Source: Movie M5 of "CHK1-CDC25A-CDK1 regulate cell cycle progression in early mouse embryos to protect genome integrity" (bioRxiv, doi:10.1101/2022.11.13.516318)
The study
The authors remove the kinase CHK1 from growing mouse oocytes (floxed Chk1, Zp3-Cre), mate these females with wild-type males, and test what maternal CHK1 does in the cell cycle and chromosome stability of the early embryo.

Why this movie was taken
It is part of the long-term live imaging of chromosomes from the zygote onwards. Embryos were microinjected with H2b-mCherry cRNA (magenta, chromosomes) and filmed by light-sheet microscopy (3 µm optical sections). Three rows, one embryo each: top, Chk1 WT (control); middle, Chk1 mKO class I; bottom, Chk1 mKO class II. Class I and class II are two groups the authors distinguish among embryos of the same mutant genotype. Left, H2B-mCherry; right, transmitted light of the same embryo. The printed clock is time after hCG administration, from 25:40 to 86:30 h, about 14 min per frame on average (methods state 10-min intervals). Magenta was denoised and auto-contrasted, so brightness should not be compared between embryos. Scale bar 20 µm.

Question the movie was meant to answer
When does each embryo divide, and how do its chromosomes and nuclei look during and after each division, with and without maternal CHK1?

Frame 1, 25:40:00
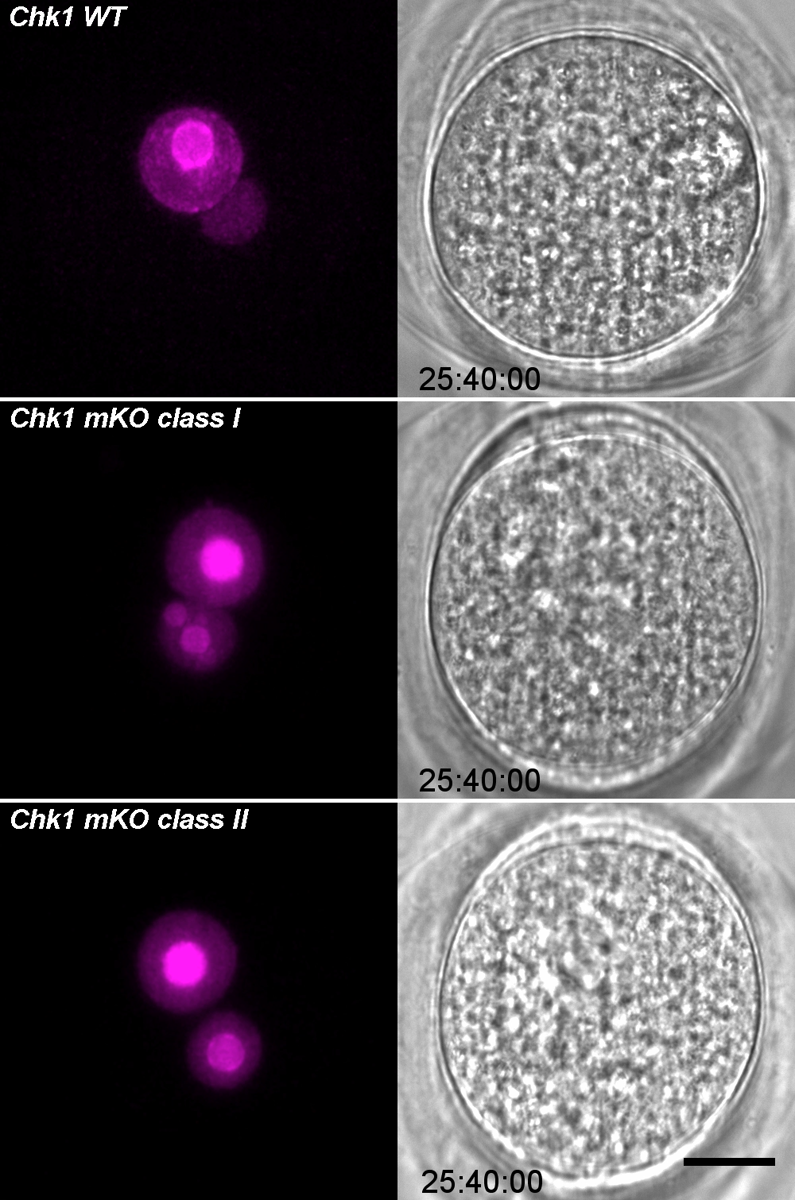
All three zygotes are still one cell in interphase, with the parental genomes in separate pronuclei. Each uncleaved egg, inside its zona pellucida, holds one large and one smaller round pronucleus lying side by side, touching or nearly so. In mouse the larger is usually paternal, so that is probably the case here. H2B-mCherry fills the nucleoplasm without condensed chromosomes, so neither envelope breakdown nor mitosis has begun. The intense round bodies inside are probably nucleolus precursor bodies with associated histone. The class I smaller pronucleus has two and the control's shows none clearly, which may be ordinary variation.

Normally both pronuclei replicate their DNA, then CDK1 activation dissolves the envelopes and the chromosomes share the first mitosis. From other work, this time after hCG falls in late S or G2, which H2B cannot distinguish. In other cells CHK1 restrains CDK1 through CDC25 and WEE1, delaying mitosis until replication is complete and damage is repaired. The mutant eggs lack the maternal supply, while sperm bring an intact allele that could provide CHK1 once the embryonic genome is activated, mainly at the two-cell stage. The first cycle therefore tests maternal CHK1 most directly: do mutants enter mitosis early, and do their chromosomes segregate intact? So far, no clear defect separates them from the control.

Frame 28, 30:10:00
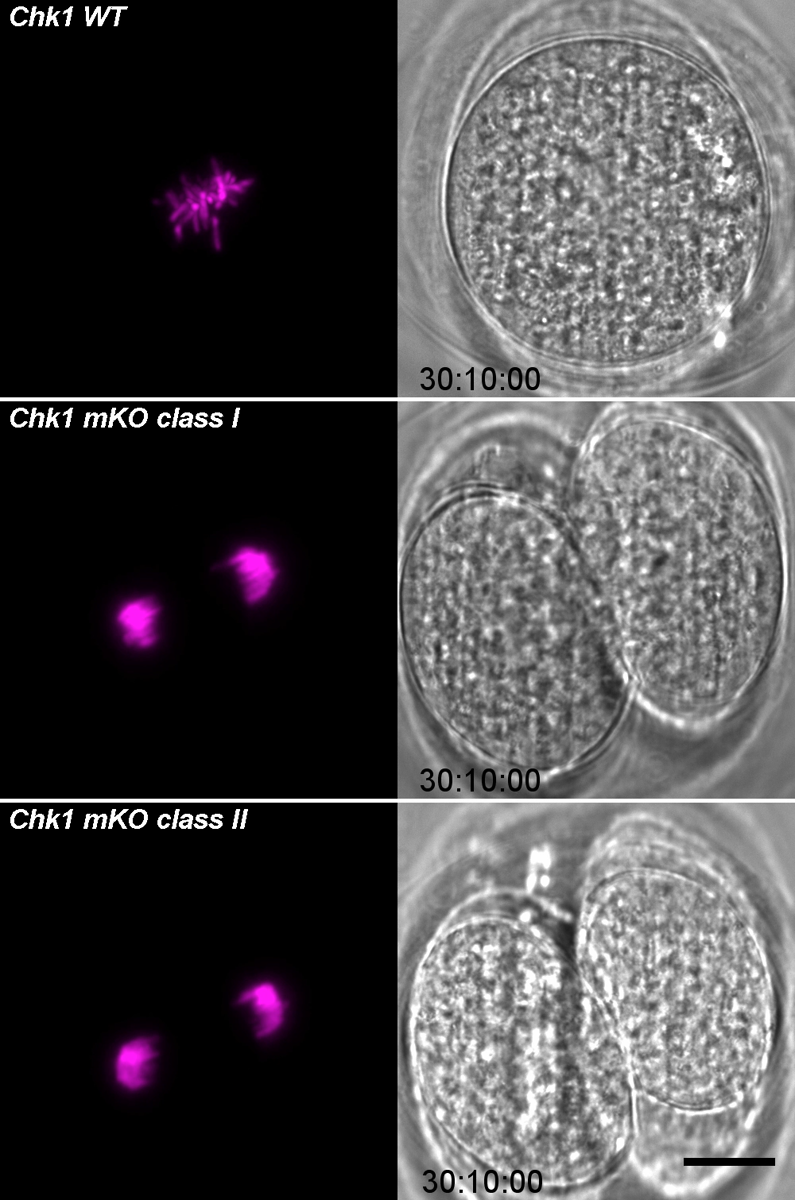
Both mutant zygotes have entered and completed their first mitosis while the control is still in mitosis. The mutants' chromatin condenses inside intact pronuclei at 28:20–28:30, and the chromosomes are released by 28:30 in class II and by 28:40 in class I, at first as two separate parental groups that then join. In the control, the larger pronucleus is still granular at 28:40, resolves into threads at 29:00–29:10 and gives a gathered group only by 29:20, with faint chromatin of the smaller pronucleus joining over the next 20–30 minutes. The mutants therefore lead mitotic entry by about 40–50 minutes.

Class II forms a plate by about 28:50 and class I by 29:10. Both separate their sister chromatids at 30:00, and by 30:10 two compact sets lie in two blastomeres, with arms trailing toward the midzone but no clear bridge or lagging chromosome. The control's chromosomes are roughly aligned at 30:10, with some arms projecting.

Without maternal CHK1, CDK1 is probably released from inhibition sooner; CHK1 inhibition likewise advanced first cleavage in parthenogenetic mouse embryos (PMC7574881). One embryo per group cannot exclude ordinary variation or differences in fertilization time. An early entry could also leave DNA under-replicated, which H2B cannot show.

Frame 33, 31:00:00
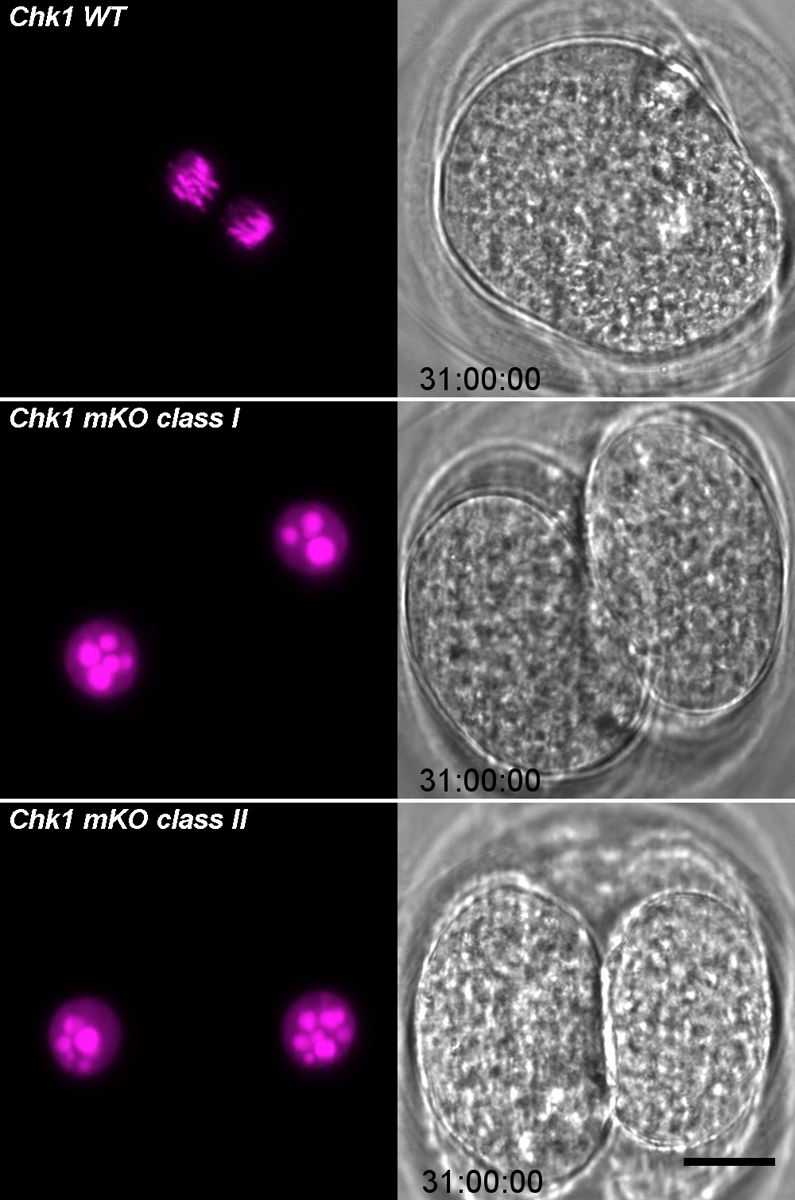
The mutant blastomeres have left mitosis and rebuilt interphase nuclei, while the control only now separates its sister chromatids. In both mutants the chromosome sets are compact at 30:20, become round nuclei by 30:30 and keep swelling to 31:00, as CDK1 inactivation probably lets envelopes re-form and import resume. Rounded bodies, probably nucleolus precursor bodies, appear inside by 30:30–30:40. In class I especially they become fewer and larger, consistent with fusion. Each mutant blastomere shows one nucleus and no resolved micronucleus, so this division looks clean in both classes, although H2B would miss small DNA lesions.

The control holds its chromosomes in a ragged plate through 30:50, then shows two sets at 31:00 without an obvious laggard. Its cell elongates and indents beside the gap, probably early cleavage furrowing. The mutants reached anaphase at 30:00, so their lead at this step is about an hour. It has grown slightly since mitotic entry, because the control takes about 100 minutes from chromosome gathering to anaphase and the mutants 80–90. That small difference may be chance, or slightly weaker restraint of anaphase.

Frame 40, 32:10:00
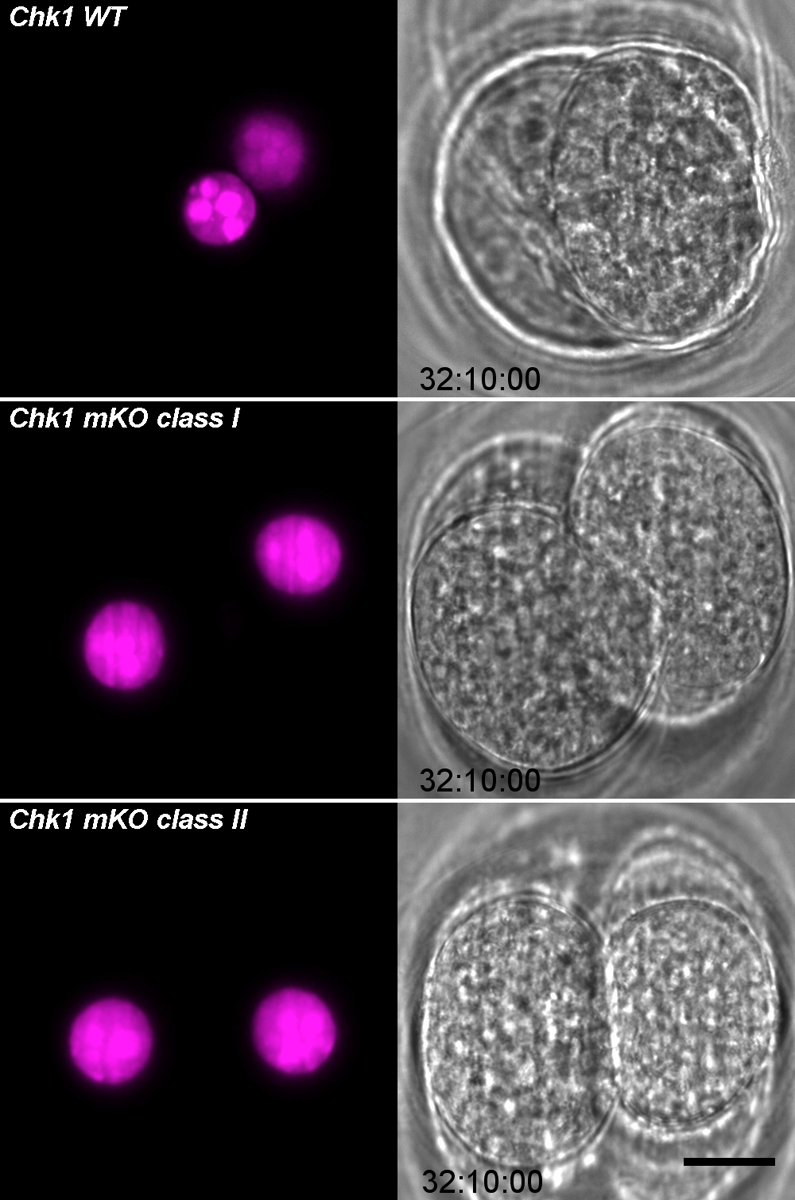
The control has now finished its first division, so all three embryos are two-cell embryos in interphase. Its chromosome sets are compact by 31:10, when a boundary between blastomeres confirms that the earlier indentation was the cleavage furrow. By 31:40 both sets are round nuclei. The nearer one holds several bright bodies, while its sister looks dim and featureless, probably because it lies deeper behind it as the blastomeres overlap. Neither shows a resolved micronucleus.

The mutant nuclei are further into interphase. They enlarge modestly, from about 16 to 18–19 µm, and their H2B-rich bodies merge visually into a brighter nucleoplasm, probably as import and chromatin decondensation continue. Some bodies in class II probably also fuse. Saturated display and light-sheet stripes exaggerate the loss of detail, so this is not recondensation.

From other work, two-cell G1 is short, so the mutants may be approaching or entering S phase, which H2B cannot show. The two classes still look alike.

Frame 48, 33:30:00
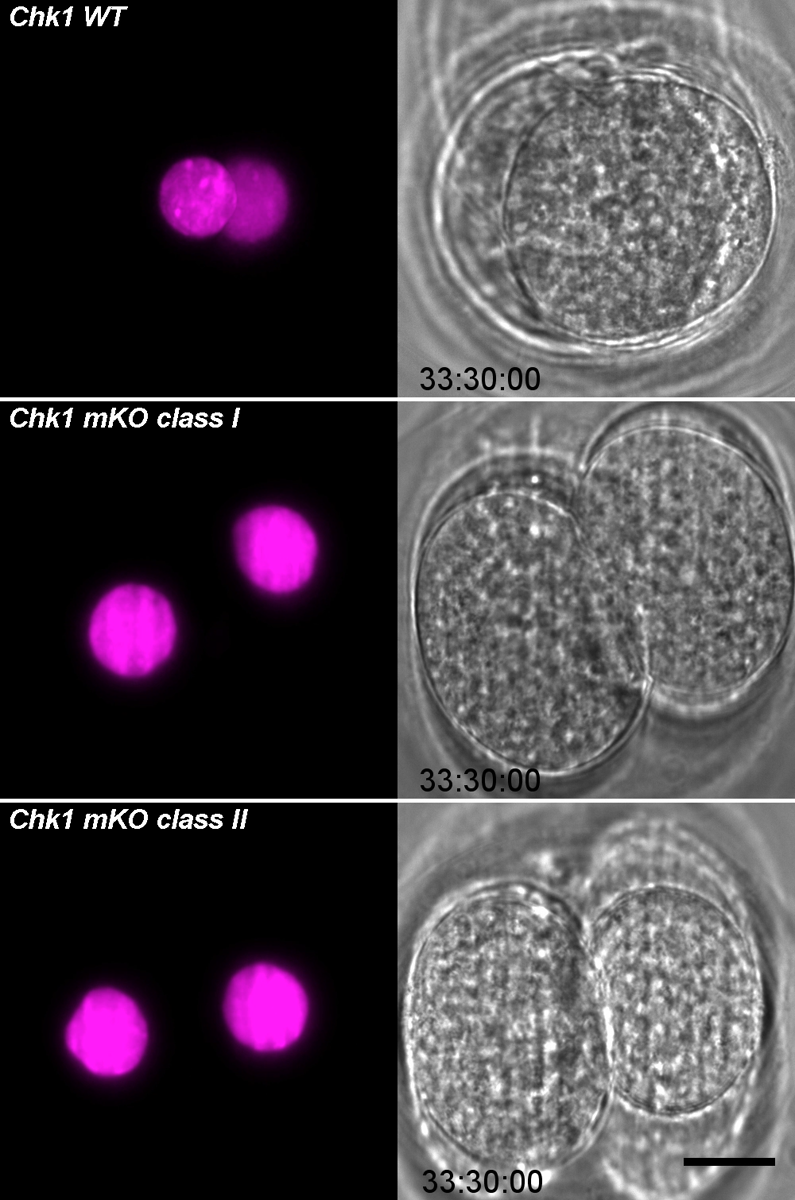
All three embryos stay in two-cell interphase, and the control now repeats the chromatin change its mutant counterparts made earlier. The H2B-rich bodies of its nearer nucleus are still distinct at 32:20, fade by 32:40 and give way to a finely granular nucleoplasm with small bright foci, probably clustered heterochromatin. The nucleus also swells slightly, from about 16 to 17–18 µm. Because this nucleus is not saturated, the change supports real H2B redistribution in the mutants too, although saturation hides their detail. Histone held in or around the nucleolus precursor bodies is probably spreading into decondensing chromatin, and perhaps being deposited as DNA replication starts, but H2B alone cannot show S phase.

The control follows the mutants by roughly the delay of its mitosis, so the early part of interphase looks similar in length. Its blastomeres shift inside the zona until their nuclei overlap in projection; each remains in its own cell. The mutant nuclei change little, and neither class shows a resolved micronucleus or chromosome condensation.

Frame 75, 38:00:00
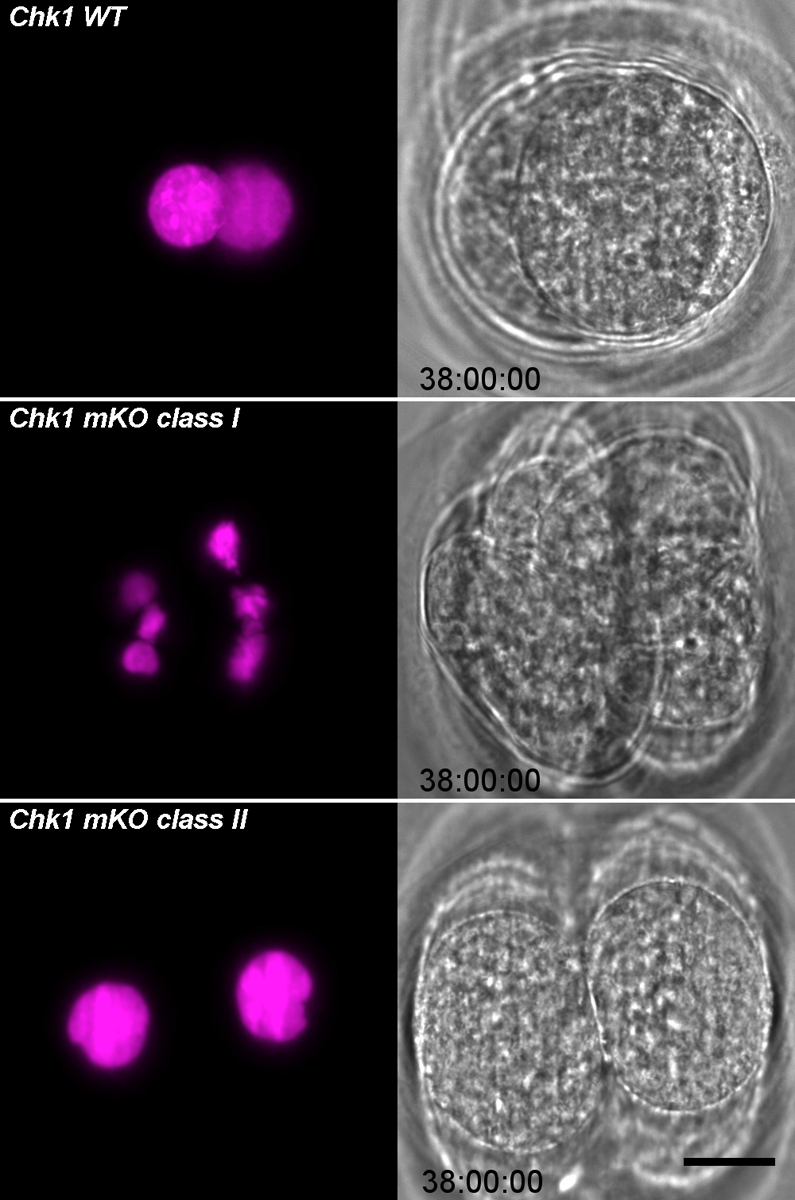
The two mutant classes now diverge: the class I embryo enters its second mitosis only about 5.5 hours after its first, while class II and the control remain in interphase. Two-cell mouse embryos usually spend many hours in G2, so class I probably skipped most of it, perhaps before finishing replication, with too little CHK1 to restrain CDK1.

One blastomere's chromatin turns granular at 35:10 and is a condensed cluster by 35:20; its sister follows by 35:50, and small chromatin pieces lie off the sister's main group by 36:10–36:30. The cells hold their chromosomes for over two hours, then begin anaphase at 37:40 and 37:50. By 38:00 each blastomere's chromatin forms three masses, the middle one lying between the outer two, and furrows subdivide the embryo. The sister sets are moving apart but leave chromatin behind, probably because broken, under-replicated or still-linked chromosomes cannot separate cleanly, though a spindle defect is possible.

Class II nuclei stay uncondensed, but one develops a persistent notch of unknown cause. Control nuclei swell slightly. Early first mitosis therefore did not predict this failure.

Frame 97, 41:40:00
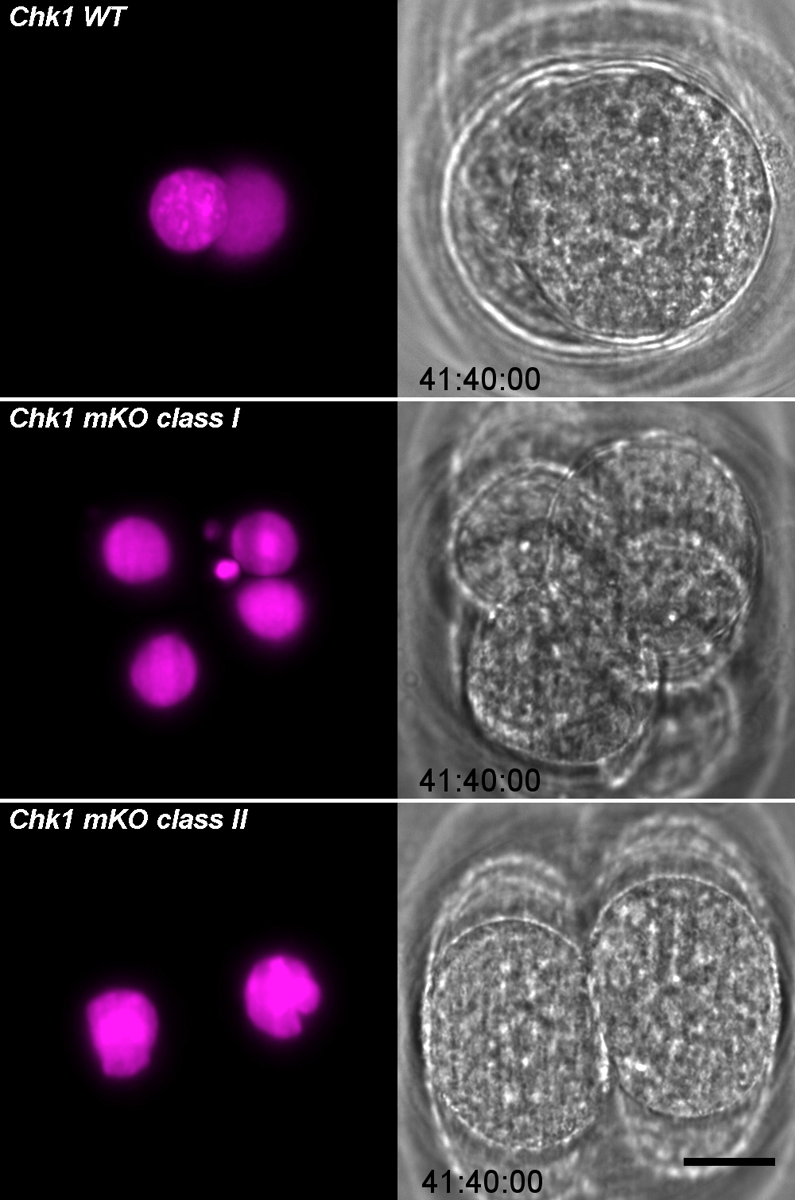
The class I embryo has left its second mitosis as four cells with four main nuclei, so most chromatin did reach opposite sides even though separation was incomplete. Between 38:10 and 38:40 strands and beads of chromatin still stretch between sisters, and three nuclei become teardrop-shaped, their tails pointing toward their sisters, as if envelopes had formed around trailing or bridging chromatin. The tails shorten and the nuclei become nearly round by about 40:30, one keeping a slight point.

In one sister pair, the middle chromatin mass is no longer separate by 38:40, probably absorbed into a nucleus. In the other, some remains outside: a fragment at 38:40, then two micronuclei, about 5 µm and 3–4 µm, persisting to 41:40. Their host cell is unclear. Mouse two-cell embryos that formed micronuclei at first mitosis all proved aneuploid by sequencing (PMC6972754), so these cells probably are too, though H2B cannot count chromosomes.

Class II and the control remain two-cell and in interphase. Class II nuclei become more irregular, one still notched and the other angular, for unknown reasons; the control's stay round, probably in G2.

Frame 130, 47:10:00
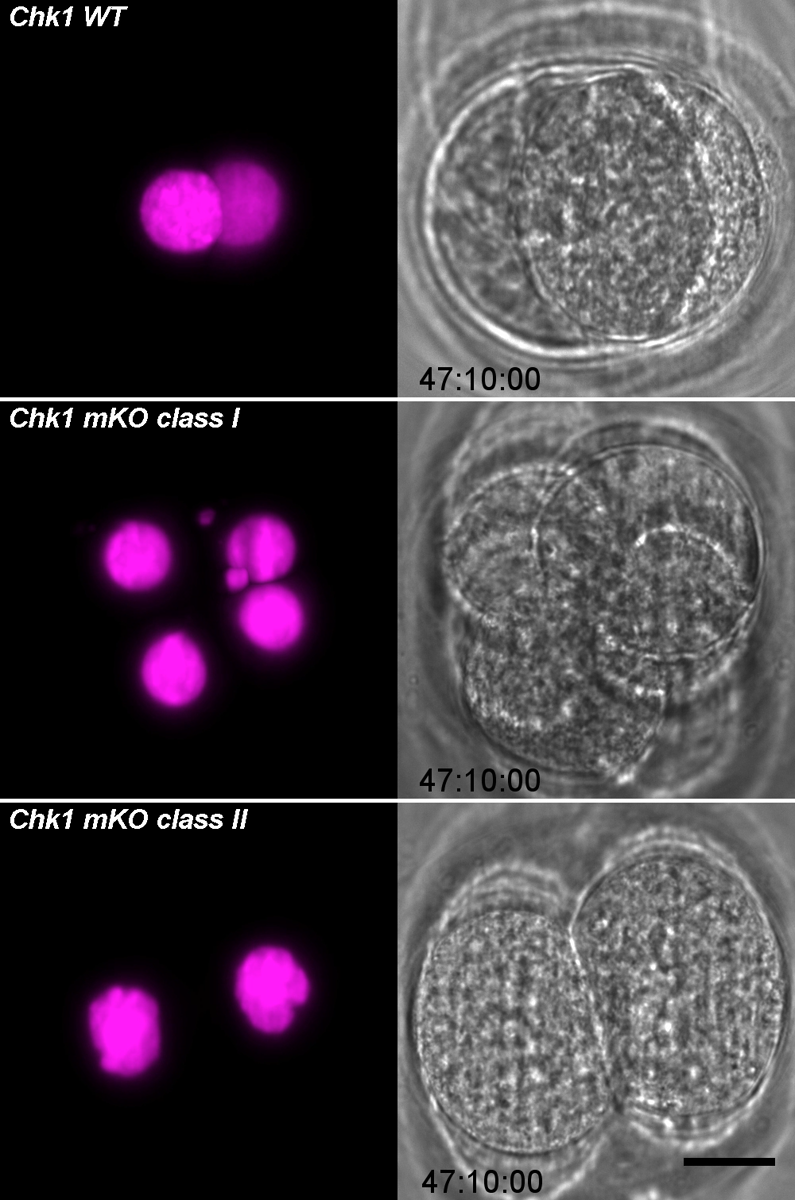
None of the three embryos divides: the control and class II remain in two-cell interphase, and class I remains in interphase with four cells. The control's 16 hours without a second mitosis fit the long G2 known for mouse two-cell embryos. Its nearer nucleus stays smooth and granular at about 18 µm, without condensed chromosomes.

The class I cells have now stayed out of mitosis longer than their two-cell parents did, about 8.5 hours against 5.5. Their rush to divide has therefore not continued, perhaps because embryonic CHK1 or another damage response now restrains CDK1, or because the cells are failing. Both micronuclei persist. The larger loses its extra brightness relative to the adjacent nucleus, probably through decondensation, although a change in depth could look similar. One main nucleus keeps a small peak.

Class II nuclei go from notched and angular to lobed on several sides, with no chromatin outside. A weakened envelope, cytoskeletal force or abnormal chromatin could each cause this. Class II is not yet late relative to the control.

